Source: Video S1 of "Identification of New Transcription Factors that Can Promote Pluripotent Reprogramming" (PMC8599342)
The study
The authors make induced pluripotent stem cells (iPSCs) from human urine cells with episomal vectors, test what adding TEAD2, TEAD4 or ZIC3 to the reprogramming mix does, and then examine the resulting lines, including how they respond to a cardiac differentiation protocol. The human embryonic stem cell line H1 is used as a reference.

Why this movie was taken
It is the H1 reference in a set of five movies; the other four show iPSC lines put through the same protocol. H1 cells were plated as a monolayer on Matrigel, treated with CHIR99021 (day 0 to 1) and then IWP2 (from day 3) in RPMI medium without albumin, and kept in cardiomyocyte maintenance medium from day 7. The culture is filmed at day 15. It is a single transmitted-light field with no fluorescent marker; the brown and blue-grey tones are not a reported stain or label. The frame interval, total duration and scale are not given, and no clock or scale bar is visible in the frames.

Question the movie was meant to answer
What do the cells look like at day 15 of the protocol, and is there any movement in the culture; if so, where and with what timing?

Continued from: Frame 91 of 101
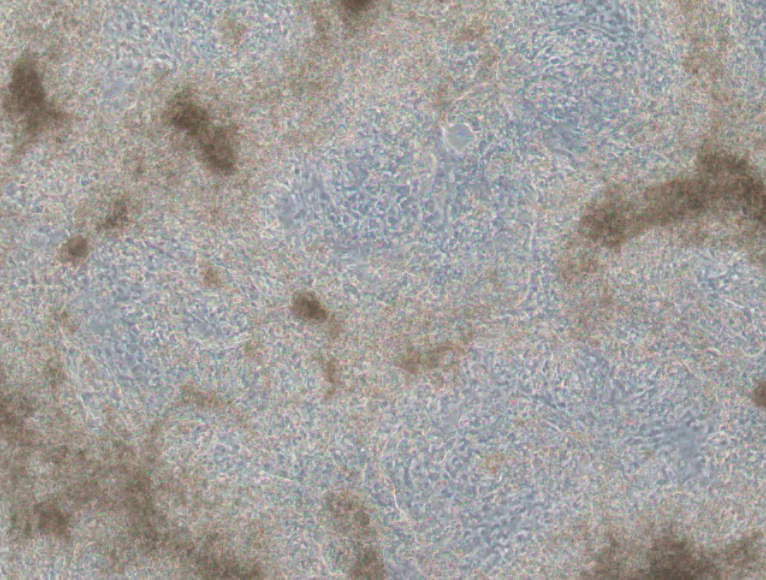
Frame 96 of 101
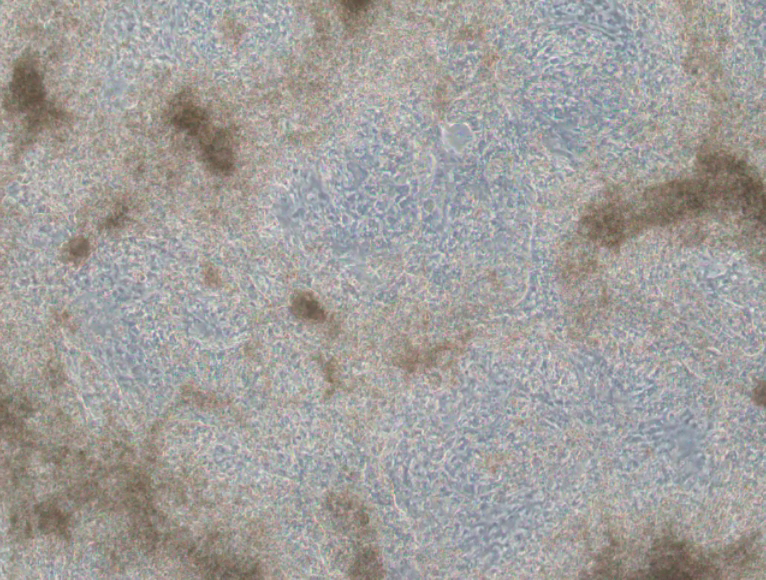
The sheet makes its seventh pull. From frame 92 the central clump moves toward the rounded clump, reaching its farthest position at frame 94, and the patch follows by about frame 95. The rounded clump reverses and travels inward through frame 96, while the flat sheet slides toward the broad ridge and the ridge begins to shift toward the centre.

The faint small clump between the two sides is not a fixed point: it travels inward in step with the rounded clump, and the tissue around it becomes most compact at about frame 96. Material is therefore being gathered between the faint clump and the central clump, which makes the flatter layer there a plausible site of shortening cardiomyocytes. A compact zone marks shortening only of the tissue as a whole, and passive cells within it would be squeezed too. The finely textured patch above the ridge is the part that really stays almost still, which shows again that the sheet deforms rather than the dish moving.

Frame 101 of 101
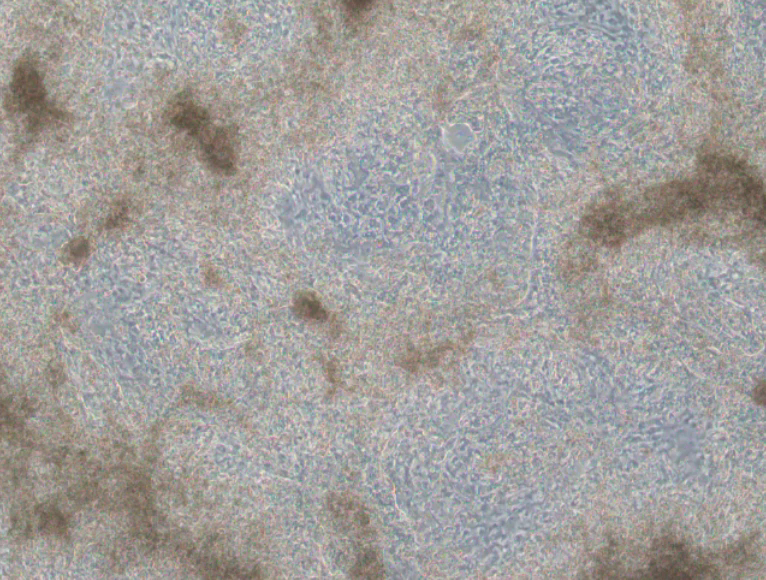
The sheet completes its seventh pull and starts to relax as the movie ends. The rounded and central clumps are closest at frame 97. The central clump recoils by frames 99 to 100, followed by the patch, and the broad ridge returns. The rounded clump peaks inward at about frame 98 and is moving back outward by frame 101. The flat sheet stays drawn toward the ridge until frame 100 and has just begun its return.

The movie thus shows seven pulls of nearly equal size, 14 to 15 frames apart, in almost the whole field. They recur in the same order, with no frame in which the sheet as a whole rests. Spontaneous beating of electrically coupled cardiomyocytes, carrying passive neighbours and clumps, is by far the best explanation; drift, focus change or migration would not give repeated, opposed and staggered motion around a still patch. The beat rate in seconds, the pacemaker site and the proportion of cardiomyocytes cannot be given, since the frame interval is unknown and neither voltage nor cell type is marked.

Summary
By day 15 the H1 cells form a confluent, uneven sheet with dense clumps and ridges, probably multilayered, and nearly the whole sheet beats spontaneously. The protocol first raises β-catenin to make mesoderm, then blocks Wnt secretion to favour cardiac fate. In other such cultures, cardiomyocytes depolarise on their own, calcium release engages myosin with actin, and gap junctions spread excitation.

Here seven pulls of nearly equal size recur. In each, the central dense clump and its patch jump toward the small rounded clump; the rounded clump moves inward by about a tenth of its diameter, and the flat sheet beyond the centre slides toward the broad ridge. The two clumps are closest at about frames 10, 25, 39, 54, 68, 83 and 97 and widest apart at about frames 4, 18, 33, 47, 62, 76 and 91. Regions recoil in turn rather than together, and the sheet as a whole never rests. Coupled cardiomyocytes moving passive neighbours are the best explanation, but calcium, voltage and sarcomeres are not visible.

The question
The movie answers most of it. The culture is a confluent, fine-textured sheet with dense clumps (frame 1), and it moves rhythmically. Movement is largest in the flat sheet between the broad ridge and the dense masses at its margin, next in the tissue around the rounded clump, and smaller but real in the ridge and the two-lobed aggregate. One finely textured patch above the ridge stays almost still, which rules out movement of the dish. Pulls come every 14 to 15 frames, and the order of regions is the same each time. For example, the central clump jumps at frames 48 to 50, the rounded clump is farthest inward at frames 54 to 55, the central clump recoils by frame 57 and the flat sheet by frame 60. About one step in ten carries double the usual motion, so the recording probably skips a little time; allowing for that, the rhythm is almost perfectly even. The rate in seconds, cell identity and cardiomyocyte proportion remain unknown.

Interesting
First, shortening seems to travel. The tissue near the two-lobed aggregate is most compact first, then the centre, then the near end of the ridge, about five frames in all. I am fairly sure of the order of movement and less sure that it follows excitation: in other stem-cell-derived cardiomyocyte sheets, contraction started at several sites although excitation crossed in one direction [PMC7511828]. Voltage or calcium imaging of the same field would show the wavefront, and blebbistatin would remove passive tugging while leaving it intact.

Second, no shared pause separates the beats, whereas the TEAD4 line filmed in the same set lies almost still between its beats. A fast pacemaker would explain this, and so would a wave that circulates and re-excites the tissue, which occurs in rings of human stem-cell-derived cardiomyocytes [PMC7070090] and in rat cardiomyocyte monolayers [PMC4452796]. My confidence in re-entry is low. Wide-field voltage mapping would find either a focus or a rotating wave, and a short pacing burst could stop a re-entrant wave but should only reset a pacemaker.

Third, the still patch lies beside strongly moving tissue. It may hold non-contractile cells, be firmly anchored, or sit where opposing pulls balance. My confidence in its stillness is high, but low in its cause. Staining the same field for cardiac troponin T and connexin 43 after calcium imaging would separate these.

